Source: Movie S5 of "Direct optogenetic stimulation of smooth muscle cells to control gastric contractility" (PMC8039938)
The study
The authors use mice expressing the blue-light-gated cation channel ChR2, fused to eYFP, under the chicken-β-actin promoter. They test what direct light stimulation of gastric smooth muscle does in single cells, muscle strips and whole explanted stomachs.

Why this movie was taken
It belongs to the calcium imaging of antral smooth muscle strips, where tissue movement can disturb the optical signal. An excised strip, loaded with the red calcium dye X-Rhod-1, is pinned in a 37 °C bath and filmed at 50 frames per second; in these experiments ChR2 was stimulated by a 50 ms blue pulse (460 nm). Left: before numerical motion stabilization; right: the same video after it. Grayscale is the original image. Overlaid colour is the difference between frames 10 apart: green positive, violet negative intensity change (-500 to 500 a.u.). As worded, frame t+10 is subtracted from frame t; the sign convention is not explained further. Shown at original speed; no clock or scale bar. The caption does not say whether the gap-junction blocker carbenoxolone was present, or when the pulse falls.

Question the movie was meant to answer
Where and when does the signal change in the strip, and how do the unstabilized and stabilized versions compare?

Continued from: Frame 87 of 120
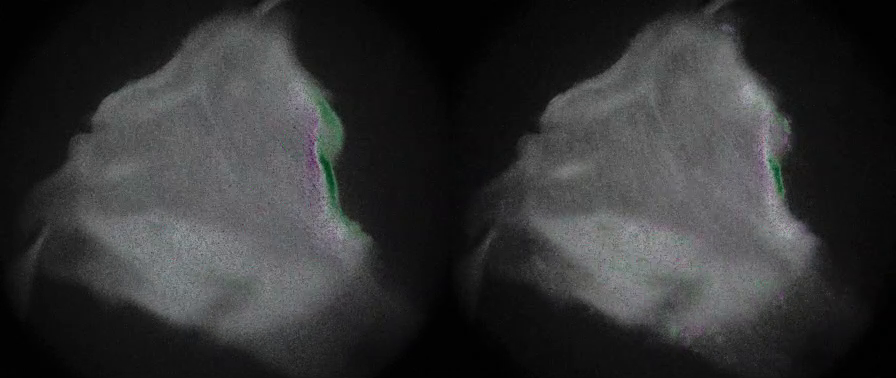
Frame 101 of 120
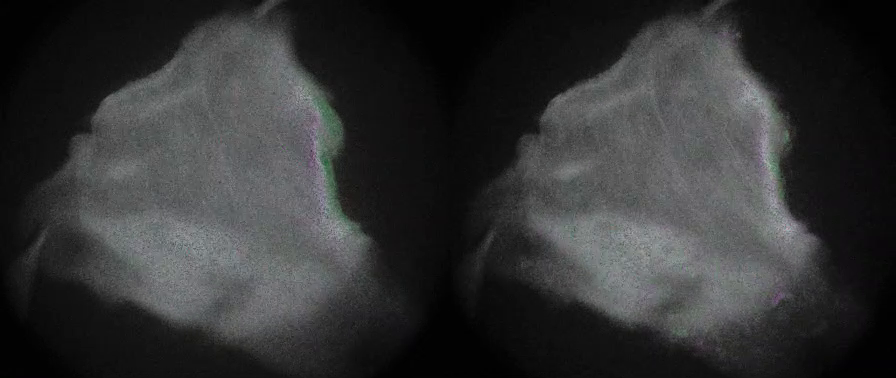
The outward return is running down, and the second push below the bulge is over. In the unstabilized version, over about 0.28 s, the positive rim keeps its sign but pales, gently at first and more clearly in the last 0.1 s, when the sharp strip just below the bulge loses most of its intensity. The negative band inside it thins and breaks up.

Lengthening has now lasted about 1.5 s, against roughly half a second for the inward stroke. This fast contraction and slow release is expected of smooth muscle, in which cross-bridges probably detach slowly and viscous tissue drags on elastic recoil.

After stabilization, the strip below the bulge fades with the edge movement, which again ties it to local deformation rather than X-Rhod-1. The faint dimming of the mid-wall that accompanied the return is dying out by the end of this interval, so calcium or wall thickness there has nearly stopped falling. No travelling front appears.

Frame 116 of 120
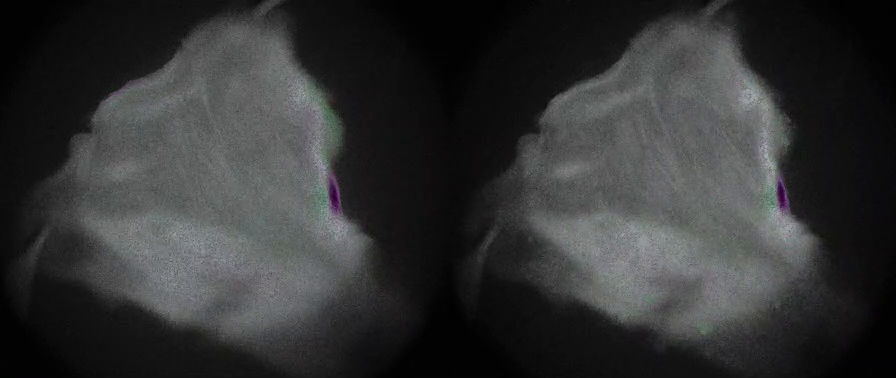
A new contraction is starting, and this time the wall brightens before its edge moves. A faint brightening spreads over the inner wall in both versions from about 0.25 s before this frame, when no bundle streaks show that the interior is sliding. Only some 0.1 to 0.2 s later does the lower free margin begin to draw inward, as a small negative spot that grows into an intense lens with a positive patch inside it, while the bulge above still drifts outward. The already bright tissue hardly changes, which argues against a lamp or exposure change. An X-Rhod-1 rise in coupled muscle leading the shortening is therefore the best reading. Focus or thickness changes are not excluded, because the signal is only about a tenth of that in the first stroke.

The lens survives stabilization, so it is local deformation. A negative line on the opposite margin disappears with stabilization. That margin was positive in the first stroke, so both margins now move inward and the sheet is not simply shifting as a whole.

The first stroke began about 2.2 s earlier. Mouse antral slow waves elsewhere came about every 12 s (PMC9223402), so light pacing, repeated spikes or local activity are possible. No pulse or front is identifiable.

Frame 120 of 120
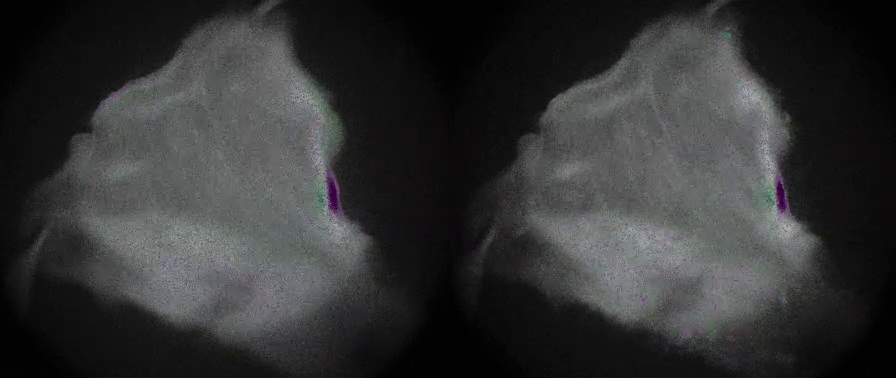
The new contraction is spreading along the free margin from a local start as the recording ends. In the unstabilized version the negative lens broadens. From its first point midway along the lower margin, about 0.2 s ago, inward movement has reached down toward the corner and up to the lower edge of the bulge. Most of the bulge is still faintly positive but fading, so its outward drift is ending without having turned. At the earlier reversal the bulge lagged the lower margin by less than 0.1 s, and here it lags by at least 0.2 s. Neighbouring bundles may be activated in turn, or the first ones may simply be dragging the rest.

The faint brightening of the inner wall holds in both versions, without a front. It fits an early X-Rhod-1 rise in coupled muscle, although thickness or focus could contribute. Stabilization again removes the opposite-margin line but not the lens, and adds small spots of changing sign at the lower edge. Correction therefore suppresses shared motion, while local deformation can still mimic calcium at the margins.

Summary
Antral smooth muscle shortens when calcium entering through voltage-gated channels activates myosin. Slow waves normally trigger this; here ChR2 could supply the depolarization. The strip was already contracting at 0 s. Its free margin was drawn inward, carrying muscle bundles behind it and reaching top speed near 0.2 s. It then slowed, along the lower margin before the bulge, and reached its shortest point near 0.5 s; the overlay, which looks back 0.2 s, flips at about 0.6 s. The lower part turned just under 0.1 s before the bulge. The relaxing margin then moved outward, fastest near 1.0 to 1.1 s, and trailed off past 2.0 s, with a second outward push just below the bulge near 1.7 s. At about 2.2 s the lower margin began a new contraction while the bulge was still finishing its return. The direction is not in doubt: the margin lies further out after the positive-rim phase, and companion videos of the same recording show the same strokes. Positive therefore means brightening over time, the opposite of the caption read literally. A smooth brightening of the inner wall rose and fell in step with the speed of shortening, dimmed faintly during relaxation, and returned 0.1 to 0.2 s before the second contraction. X-Rhod-1 calcium, tissue thickness or both could explain it.

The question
The movie answers most of this. Signal changes concentrate at one free margin and the bundles behind it, peaking near 0.2 s, reversing by about 0.6 s and restarting near 2.2 s. Stabilization removes most bundle streaks and the opposite-margin lines (frames 11, 47, 120), so these came from tissue displacement. It reduces the rim bands but leaves residuals where tissue deforms, including the lens in frame 120, and adds small spurious spots (frames 24, 65). The smooth inner haze survives it (frame 11), making it the best calcium candidate. It spares the already bright tissue, so a lamp change is unlikely, but during the first stroke it tracks the movement too closely to exclude thickness or focus. No travelling calcium front or light pulse is identifiable, so light-evoked calcium is not established. The match to companion videos labelled as before carbenoxolone indicates that gap junctions were not blocked.

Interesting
First, the lower margin reversed before the bulge and began the last contraction without it; inward movement then spread along the margin over about 0.2 s. It could be a local initiation site or simply more firmly tethered. I am confident of the order and unsure of the cause. Re-pinning the strip, or mapping voltage with contraction blocked, would separate these.

Second, the inward stroke took roughly half a second and the return at least 1.5 s, with a late local push. Slow cross-bridge detachment and tissue viscosity could prolong relaxation. I am confident of the asymmetry, less so of its cause. Simultaneous force recording, with and without a myosin phosphatase inhibitor, would test it.

Third, the second contraction began only about 2.2 s after the first and was preceded by faint brightening. Antral slow waves in control mice came about every 12 s, with a half-maximal duration of about 2.2 s (PMC9223402), so two contractions on one slow wave, light pacing or irregular local activity are all possible. I am moderately confident that brightening came first and unsure of the trigger. Longer recordings with logged pulses, and light-free and ChR2-negative controls, would distinguish them.

